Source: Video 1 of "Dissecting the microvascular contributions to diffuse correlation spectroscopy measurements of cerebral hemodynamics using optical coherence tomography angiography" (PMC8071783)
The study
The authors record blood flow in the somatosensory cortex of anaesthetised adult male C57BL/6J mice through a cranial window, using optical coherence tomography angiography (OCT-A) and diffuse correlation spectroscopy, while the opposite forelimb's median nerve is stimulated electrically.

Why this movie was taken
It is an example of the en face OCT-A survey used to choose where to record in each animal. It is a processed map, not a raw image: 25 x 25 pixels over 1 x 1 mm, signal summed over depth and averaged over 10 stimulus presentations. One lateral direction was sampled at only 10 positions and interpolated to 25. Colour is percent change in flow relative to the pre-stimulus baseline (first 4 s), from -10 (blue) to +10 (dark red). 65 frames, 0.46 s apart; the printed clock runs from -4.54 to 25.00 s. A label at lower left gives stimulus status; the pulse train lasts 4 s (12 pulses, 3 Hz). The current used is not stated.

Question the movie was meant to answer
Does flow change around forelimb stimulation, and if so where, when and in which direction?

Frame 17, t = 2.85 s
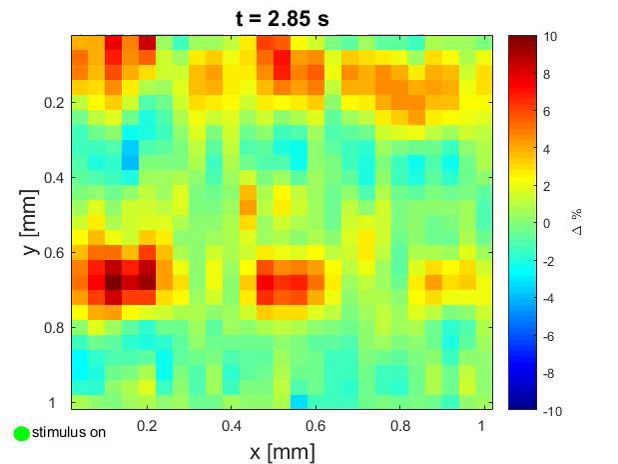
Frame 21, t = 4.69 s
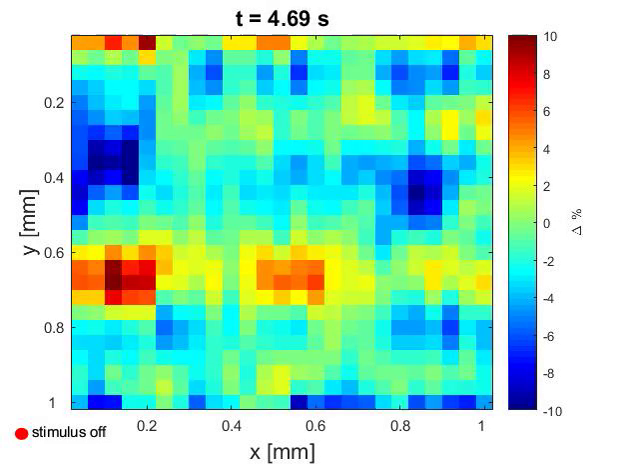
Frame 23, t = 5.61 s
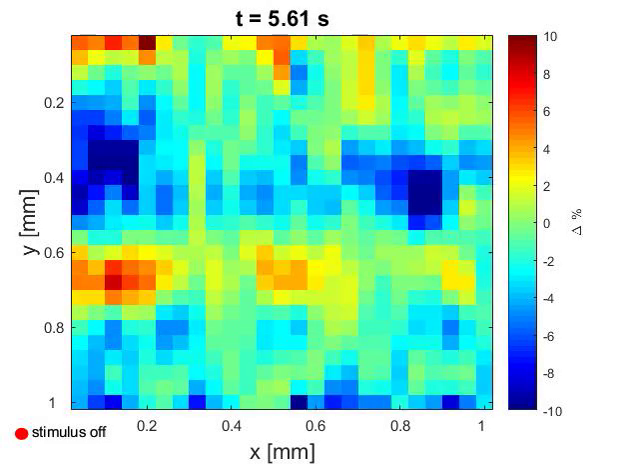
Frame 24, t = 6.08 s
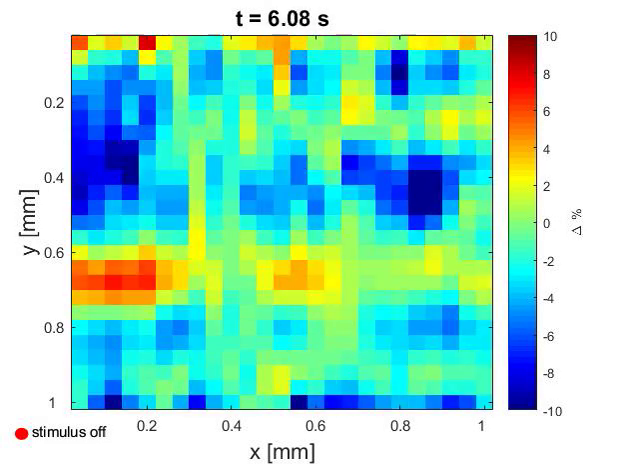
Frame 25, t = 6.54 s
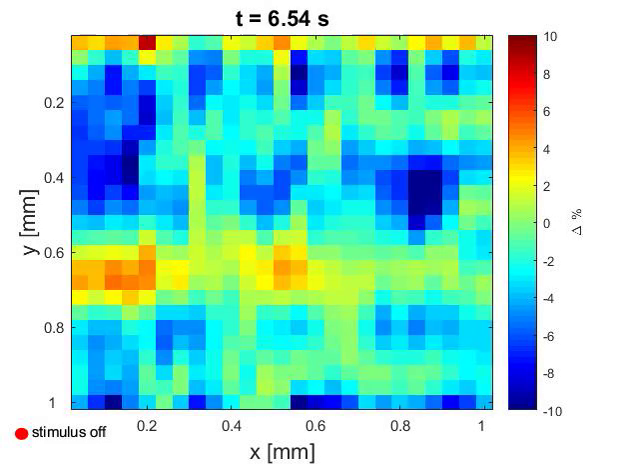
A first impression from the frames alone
A slow, widespread flow decrease starts during the evoked rise, outlasts it by over ten seconds, and shares one time course across separate regions. Seen: small decreases of about -2 to -4% are already present at 2.85 s, while the strongest evoked territory is at its peak. The main dips reach the -10% display limit by 4.69 s. They and the far border hold a plateau to about 15 s, then recover together by about 22-25 s. Several sampled lines take part, so a single bad line cannot explain it. Known: sensory stimulation can make cortical arterioles dilate and then constrict, with neuropeptide Y acting on Y1 receptors as one driver (PMC4933561). Inference: the decrease overlaps the rise and persists after it, which fits a slow constriction better than simple diversion of blood. A shared pressure fall, drift, tissue displacement or changed shadowing under surface vessels remains possible. If vascular, the net response to forelimb input over this square millimetre would be dominated by decrease for most of the trial.

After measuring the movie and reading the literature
Long blood-flow dip after paw stimulation
In this one mouse, brief paw stimulation was followed by a drop in the blood-flow signal, strong on 3 of 10 scanned lines and lasting well over ten seconds; the authors already report such an after-dip, and the movie cannot show whether vessels narrowed.

What cannot be tested comes first. This is one survey of one mouse, without unstimulated trials, blood pressure, depth data or vessel diameter. It can show a change of OCT-A signal, but not its cause.

The slow decrease is there. The movie contains ten scanned lines, interpolated to 25 rows. Three of ten, at y 0.36, 0.47 and 1.0 mm, stay below three baseline SD in every one of 21 frames from 5.6 to 14.8 s, at about -4 to -5%. Five others are weaker and less consistent; two do not dip. Integrated over the field, decrease outweighs the earlier increase about ninefold.

Its timing is more ordinary than the first reader suggested. The left dip begins falling at 2.4 s, but 41 of 50 strong dip pixels reach half depth at 3.5-5 s, around the end of the 4 s train, and only 4 of 50 sooner. The early fall and the strongest rise lie on different lines, recorded in different trials; clear coexistence within a line is seen on 1 of 10. Recovery is about half at 21 s and incomplete at 25 s. The similarity of time course is strong for the three main lines (R2 0.93-0.97) but not for every site.

I read this as the usual post-stimulus undershoot. A small rise comes first in 40 of 50 dip pixels, though clearly in only 20. The paper reports the undershoot across 11 animals, and Fig. 4c shows these very dips. It also expects more undershoot away from the response centre. Across the ten lines, those with less early rise do dip more (Spearman 0.73), but within lines the relation almost vanishes (0.18), so recording-block differences could explain it.

Vasoconstriction is known after sensory stimulation, and remains untested here. Systemic influence deserves respect: in ketamine/xylazine mice, undershoots disappeared when ventilation was controlled. A uniform pressure fall alone fits poorly with two lines spared and a range of -9.2 to -0.1% along one line. Diversion is unlikely because the dip outlasts the rise. Sideways displacement alone cannot lower a whole line; depth shift or optical change remains possible.

One possible novelty, decrease without prior rise, shrank on checking to one strongly dipping border line of ten. It carries little weight. Interleaved blank trials, lines visited in random order, and pressure recording would settle most of the doubt.

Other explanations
Shared pressure or breathing/CO2 change (about 20% as main cause; could contribute to an undershoot). For: similar course on 3 separately scanned lines; anaesthetised mice with no ventilation mentioned; undershoots disappeared under ventilated normocapnia in PMC7317444. Against: a uniform fall does not leave 2 of 10 lines without a plateau dip nor explain -9.2 to -0.1% along line 4. Needed test: pressure recording; not available.
Diversion/steal (about 5%). For: dips neighbour rises. Against: persists after line 7 has lost half its rise (8.4 s), and is about nine times larger when integrated.
Tissue displacement, refractive index or shadowing (about 15%). For: paper raises a refractive-index change peaking near 10 s, calling an effect improbable; line 2 shows a +/- neighbouring pair. Against: sideways shift alone cannot lower whole lines (25 of 25 columns negative on lines 4 and 9 and 10). Depth or y shift not excluded. Needed test: reflectance and depth-resolved data; not available.
Drift or carry-over (about 3%). Baseline slope in dip lines 0.12+-0.06 %/s is small, but it points the way incomplete recovery would, and trial ends do not join baselines smoothly (line 7 left patch ends at +4.5%), which I cannot explain.
Spline ringing (under 2%): at most -1.3% for a +8% line and 0 at sampled lines.
Movement during the pulse train: could raise signal at 0-4 s and sharpen the step at 4 s; cannot make a later deficit. Not tested.
(Percentages overlap because causes may combine.)

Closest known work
NEAREST: PMC8071783 (source, opened). Same undershoot by OCT-A and DCS in 11 animals. Left as new: only per-site timing in one survey, which is description rather than a finding.
PMC4933561 (passages opened): sensory-evoked arteriolar dilation then constriction; Y1 pathway shown with optogenetic drive; cites surround constriction. Diameter, not OCT-A.
PMC7317444 (passages opened): mouse forepaw stimulation; undershoot under spontaneous breathing, absent under ventilated normocapnia. Ketamine/xylazine, not xylazine with low isoflurane.
PMC11785022 (preprint, passages opened): ablating type-I nNOS neurons removed the blood-volume undershoot; whisker stimulus, 2-4 s window.
PMC4748280 (passages opened): decreased CBF beside increased CBF by laser speckle; cat visual cortex.
PMC13138759 (passages opened): model of post-stimulus constriction.
PMC8222234 (passages opened): xylazine and dexmedetomidine are vasoconstrictive alpha-2 agonists; background only.
PMC7495356 (word search inside): OCT angiography of whisker response; no undershoot passage returned. Other hits were read as abstracts only.

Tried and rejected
Rejected as causes: clipping (1.2% of pixels); spline ringing; sideways displacement alone; fixed column gain (between-line correlation of late profiles 0.07, circular-shift p 0.03, a check: weak but not zero).
Withdrawn from my first report: 'line 4 falls without a rise', and 'line 9 delayed' (threshold and cross-correlation disagree).
Line 1: frame 1 averages +5.7% and biased its baseline; excluding it changes the plateau from -0.4 to +0.5%, and removes the apparent coexistence of dip and rise there.
Against a centre-surround reading: within-line early/late correlation 0.18.
Residual fluctuation between lines correlates 0.01, consistent with separate recording.

